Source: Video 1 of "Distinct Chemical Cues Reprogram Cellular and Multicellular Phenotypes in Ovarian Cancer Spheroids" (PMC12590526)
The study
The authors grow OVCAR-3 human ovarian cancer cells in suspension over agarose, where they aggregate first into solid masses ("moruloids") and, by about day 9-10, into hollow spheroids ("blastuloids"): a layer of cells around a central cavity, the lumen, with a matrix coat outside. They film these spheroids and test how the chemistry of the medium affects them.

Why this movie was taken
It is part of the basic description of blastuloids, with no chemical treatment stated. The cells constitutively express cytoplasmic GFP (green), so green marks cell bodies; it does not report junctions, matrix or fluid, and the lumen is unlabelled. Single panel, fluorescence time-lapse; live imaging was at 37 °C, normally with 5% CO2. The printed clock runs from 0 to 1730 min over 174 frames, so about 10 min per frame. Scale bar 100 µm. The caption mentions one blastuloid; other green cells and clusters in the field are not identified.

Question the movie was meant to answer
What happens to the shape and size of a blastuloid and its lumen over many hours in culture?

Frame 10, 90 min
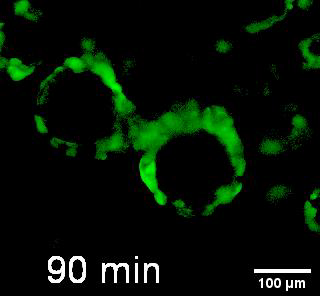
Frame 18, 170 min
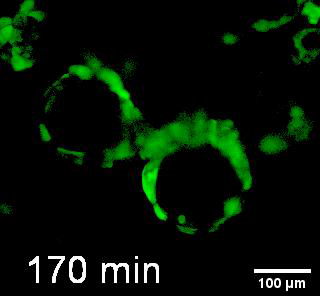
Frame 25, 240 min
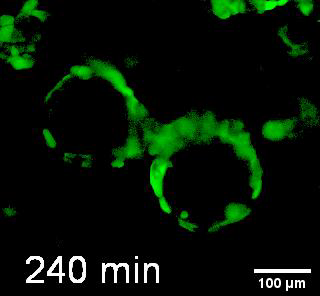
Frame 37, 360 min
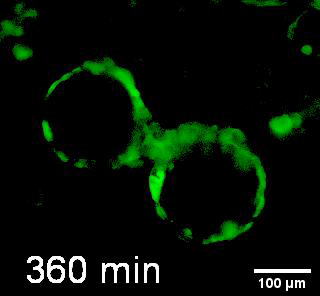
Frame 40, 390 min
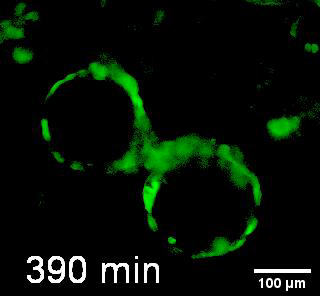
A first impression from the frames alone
Collapse has no fixed size threshold: the wall fails at very different diameters. The blastuloid drops from about 164 µm at 80 min, yet later passes that size and reaches 184 µm before failing. It then fails again from about 149 µm at 780 min, from a still smaller lumen at 970 min, and from about 147 µm at 1540 min. A simple rule of rupture at a critical stretch does not fit. The wall may be strengthened or remodelled during the first ten hours and weakened by the largest collapse, or failure may depend on random local events such as cell rearrangement or extrusion. This is inference from one spheroid.

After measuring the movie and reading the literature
Hollow cancer spheroids collapse at differing sizes
A hollow ovarian-cancer spheroid deflates several times from unequal cavity sizes, but the smallest of these belong to one stepwise collapse, the rest differ only modestly, and the paper's own supplementary graphs already plot such drops.

Pressure, junctions and wall stress were not measurable here, and SI Fig. 2, which follows nuclei in 3D through one collapse, was not viewed before the calls ran out. What follows concerns diameters only.

A blastuloid is a bag of cells that fills with fluid and sometimes deflates. If it gave way at a fixed cavity size, every drop would start from the same diameter. In 4 of 4 blastuloids that could be followed (two here, one each in Videos 2 and 6) the starts are unequal, but the contrast is smaller than the first reader implied.

In the main blastuloid drops start at about 158 µm (80 min), perhaps 163 (500 min), 174-181 (710 min), 135-140 (780 min), 91-96 (970 min) and 147-153 µm (1540 min). The reader's numbers hold within about 10%. Yet the 780 and 970 min drops follow the 710 min failure with hardly any refilling, so they are steps of one collapse. Of the remaining four starts, three are alike within error; only the one near 178 µm stands out, though three separate fits agree on it. The attached neighbour starts at about 155, 130 and 160 µm: one of three differs.

Tilt could produce a 10-15% difference in one section. Video 6 argues against tilt as the whole story: in brightfield a blastuloid falls from about 175-180 µm, refills to about 145, collapses more deeply, then grows past 145 (by eye). In Video 2 one blastuloid declines from about 126, 93 and 74 µm; a poorly tracked one gave nearly equal starts, 80 and 89 µm. Acid-treated blastuloids show no collapse in sampled frames.

The likeliest account is a leak that depends on wall state as well as size, with incomplete resealing producing further drops. The authors' dye loss and junction changes fit, but this movie shows neither. Strengthening over ten hours rests on one rise. Weakening after the large collapse is not supported, since the last start is near the first. A constant wall stress remains open.

The paper plots the raw material. SI Fig. 1 gives hourly diameters of 15 untreated blastuloids; at least four drop from clearly different sizes, while others drop from nearly equal ones. Fig. 1H shows a later, partial collapse from a smaller ratio. Pancreatic organoids collapse heterogeneously, and Hydra spheroids change rupture size when a mouth forms. What remains new is the explicit comparison and the stepwise collapse at 10 min resolution: a modest addition to known behaviour.

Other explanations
1. Critical wall stress or strain, roughly constant, hidden by changes of wall thickness, cell number or rest length (about 22%). For: filled starts mostly cluster at 150-163 µm, with 178 the exception; wall thick at 80 min, thin at 500-700 min. Against: about 130 in the neighbour, drops from 135-140 and 91-96, and Video 6's regrowth past its second failure size. No stress measured.
2. Active contraction, or halted secretion, rather than passive leak (about 10%). For: the 710-740 and 780-830 min falls take 30-50 min; authors list contraction as possible. Against: 80->90 min takes one frame; dye leaves on collapse, though contraction could also expel it.
3. Tilt, focus or section change (about 9%). For: single section, rotating pair, clock covering wall at 450-780 min; main gap is only 10-15%. Against: outer outline shrinks and wall thickens with the lumen; brightfield Video 6 shows it too. May explain the 500 min step.
4. Pull from the attached neighbour as sole cause (about 4%). For: joint changes near 500-510 and 1540-1550 min; neighbour collapse at 670-720 min. Against: the 80 and 970 min drops have no neighbour collapse.

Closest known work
Nearest opened: PMC12590526 (source): SI Fig. 1 plots repeated drops from unequal sizes. Left as new: only the explicit comparison of starting sizes and the stepwise, unrefilled collapse at 10 min resolution.
PMC7903752 Hof 2021 (opened, keyword passages): pancreatic organoids inflate and suddenly collapse; heterogeneous, unsynchronised; model ruptures at a set neighbour distance. Same phenomenon; no cycle-by-cycle failure size in those passages.
PMC8664257 Hydra 2021 (opened, keyword passages): rupture at critical stretch, then smaller, more frequent deflations once a mouth forms. Same principle that failure size can change; different organism and cause.
PMC8358442 Langthasa 2021 (opened, keyword passages): lumen fluctuations in OVCAR3, G1M2 and patient blastuloids; no failure-size measure in those passages.
PMC11949850: search listing only, not opened.

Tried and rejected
First tracker locked onto internal cells after about 980 min: late values discarded. A check returned no output. A check mis-fitted frames 1-2 and stopped at frame 84. A check tracked the late lumen backward; a check repeated at three thresholds. In Video 2, tracks B and C were largely lost. Seven searches found no paper measuring failure size cycle by cycle; titles and abstracts only, so absence is weak. Not run, no calls left: digitising SI Fig. 1, viewing SI Fig. 2 and 7, Videos 3 and 5, wall-thickness or stress estimate.

